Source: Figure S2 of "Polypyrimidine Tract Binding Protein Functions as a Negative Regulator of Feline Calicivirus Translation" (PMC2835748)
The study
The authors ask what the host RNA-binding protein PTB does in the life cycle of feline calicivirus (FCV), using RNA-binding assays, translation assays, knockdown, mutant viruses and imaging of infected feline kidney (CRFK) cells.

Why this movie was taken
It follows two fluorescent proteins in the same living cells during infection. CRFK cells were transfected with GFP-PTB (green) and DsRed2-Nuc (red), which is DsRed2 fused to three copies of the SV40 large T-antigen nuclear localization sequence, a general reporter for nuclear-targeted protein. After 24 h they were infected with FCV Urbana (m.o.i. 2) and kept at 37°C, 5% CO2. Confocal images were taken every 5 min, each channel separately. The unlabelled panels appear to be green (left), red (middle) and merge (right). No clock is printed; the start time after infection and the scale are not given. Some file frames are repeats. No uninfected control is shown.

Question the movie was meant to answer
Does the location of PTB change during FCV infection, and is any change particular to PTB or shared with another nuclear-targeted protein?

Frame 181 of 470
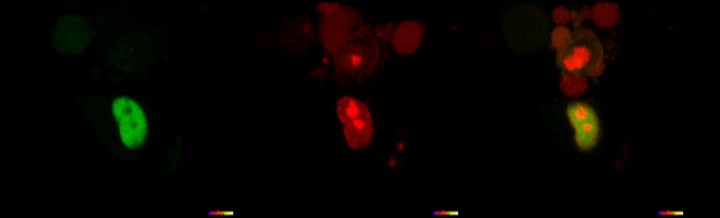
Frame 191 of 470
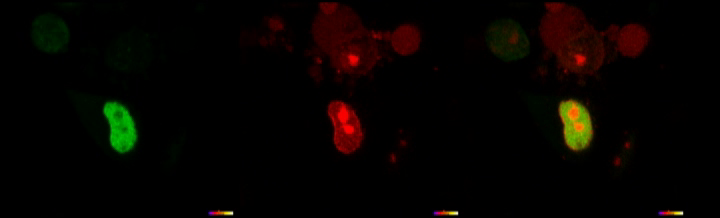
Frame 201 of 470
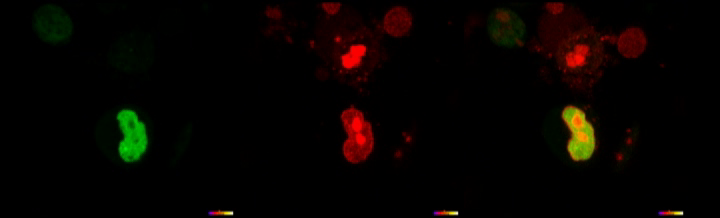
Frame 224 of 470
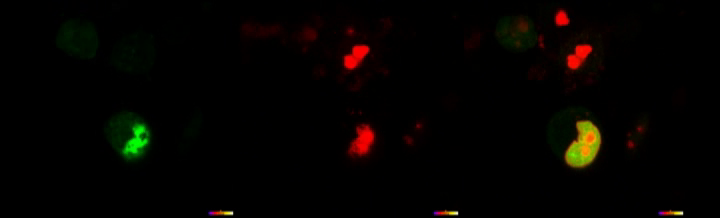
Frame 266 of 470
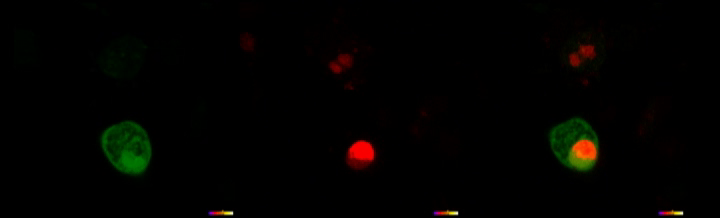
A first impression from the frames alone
DsRed2-Nuc leaves the nuclear remnant and later returns to it as a large lobed mass. Seen: the upper cell's two-lobed mass (merge at 181) is reduced to a small core at 187-200, then a bright lobed mass of similar arrangement reappears in the red panel by 200 and the merge by 201-213. In the lower cell only a small round core remains at 314-333, and a bright lobed mass replaces it by 346 as the balloon dims. The return accompanies loss of diffuse DsRed2-Nuc in both cells. Inference: the chromatin scaffold persists, the basic reporter is temporarily competed or salted off, then rebinds when soluble ions, RNA or ATP are lost through a permeable membrane. The return could therefore mark final plasma-membrane permeabilisation.

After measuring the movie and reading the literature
Nuclear marker leaves dying nucleus, then returns
In the two brightly labelled, virus-infected cells that died in view (2 of 2), a red nuclear marker spilled from the shrunken nucleus into the swollen cell and about 36 and 52 minutes later collected again on the nuclear remnant, after most of the green protein signal had faded; the cause is untested.

The tests that would settle the mechanism are missing from this data set: DNA dye, membrane dye, z-stack, red protein without the nuclear signal, and uninfected dying cells. What follows rests on 2 of 2 bright cells that die in view, in one movie.

DsRed2-Nuc was a marker for nuclear-targeted protein. In the lower cell the condensed nucleus holds a saturated red cap until frame 306. The cell then balloons, red fills it, and the bright area falls from 448 to 136 px by 319. From about 331 it grows again to 429 px at 354, while the balloon drains. The upper cell does the same earlier: 441 px at 174, 74 at 184, 389 at 199. Half-release to half-return takes 52 and 36 min. The observation is confirmed.

Optical causes are limited but not zero. A refocus occurs at 179-181, and the upper mass covaries with the neighbouring cell (r 0.84 in red). However, the neighbour's mean changes by 14% in red and 4% in green while the mass changes 2.3-fold. In the lower event, two reference objects do not follow the 1.8-fold change. Local movement of the remnant alone cannot be excluded. Shape recovery is good evidence in the upper cell (IoU 0.83, disc 0.65) but weak in the lower (0.84, disc 0.77).

The strongest evidence for reassociation is that red on the remnant rises in absolute terms while diffuse red falls. The bound/free ratio alone is not enough: GFP-PTB's ratio also rises, from 1.5 to 16, although its nuclear signal stays flat at 13-14. I infer that red rebinds the remnant; whether the binder is chromatin, and whether affinity, competition or compaction changed, is untested. Clipping prevents a mass balance.

The proposal that return marks final permeabilisation needs narrowing. In both cells GFP half-loss comes about 42 min before red half-return, near the red release. If GFP leaks, the membrane opened earlier; acid quenching or breakdown would also fit.

S1 cannot test the event, because it has no NLS-tagged red protein. The source paper reports the release at about 14.5 hpi and Figure 6B stops there; I found no mention of return, and Figure 5 shows a different, fixed-cell experiment. The nearest paper opened describes HMGB1 immobilised on apoptotic chromatin (PMC2713420); what remains new is the release-then-return sequence in two cells. The literature search was short. This is a lead for a simple dye experiment.

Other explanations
1. Remnant swells or decondenses and then recondenses, diluting and concentrating red signal in place (0.20). For: chromatin compaction in permeabilised HeLa cells responds to divalent cations (PMC3694102); no DNA dye here. Against: red fills the balloon and later drains, so at least part of the protein moved. May occur together with rebinding.
2. Focus or z-movement of the remnant (0.15). For: single plane, swelling cells, refocus at 179-181, covariance with reference objects. Against: reference changes of 4-14% against 1.8- to 2.3-fold; two cells at different times; a sharp small core persists. A movement of only the remnant within its own cell cannot be excluded.
3. Change in fluorescence in place (pH, quenching, concentration effects) (0.07). For: whole-cell red doubles at release and clipping hides amounts. Against: nucleus and balloon change in opposite directions during return.
4. Gain, display scaling or splicing (0.02). Against: third cell and static upper remnant do not follow; frame repeats are regular.
5. Re-import through nuclear pores (0.01). Against: it happens after ballooning and GFP loss (inference).

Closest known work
Nearest opened: PMC2713420 (passages): HMGB1-GFP becomes partly immobile on chromatin in apoptotic HeLa cells, dependent on caspase-3. Same: a nuclear protein held more tightly by dying nuclei. Differs: no release followed by return; HMGB1 is a natural DNA binder. Left as new: only the release-then-return sequence of an NLS reporter, in two cells.
PMC3694102 (passages): ATP, divalent cations and polyamines control chromatin compaction in live and permeabilised HeLa cells. A possible mechanism; no reporter rebinding.
PMC8720079 (passages): gradual, size-dependent permeabilisation in secondary necrosis; dextrans and SYTOX, no return.
PMC10657445 (passages), PMC12401683 (passages): NINJ1, rupture and HMGB1 release; no return in the passages read.
PMC5668281 (passages): HMGB1-GFP release with a streptavidin-NLS3 hook; release only.
PMC4635527 (opening only): ischaemic chromatin compaction.
Fixation-induced nuclear homing of basic proteins (VP22, Tat) is a memory lead; the search did not find it.

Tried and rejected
A check masks were wrong (the nuclear mask took the background); not used. A check nuclear ROI loses the drifting cell after frame 366; later values not used. Shape match as strong proof: weakened for the lower cell by the disc comparison (0.77 against 0.84). Rising bound/free ratio as proof of affinity change: rejected as sufficient alone, because GFP's ratio rises too. Puncta in the upper cell rise from 55-69 px (166-169) to 107-203 px (196-211) but are noisy. S1 red mass at 392-417 appears where no earlier cell is seen and goes again: taken as debris. S1 ring-shaped red cell shows no central filling but keeps its red and may never rupture, so not a valid negative control. Upper mass later fades (area >120 from 324 to 6 px between 239 and 261); loss or focus, unresolved. A check: no searches left.

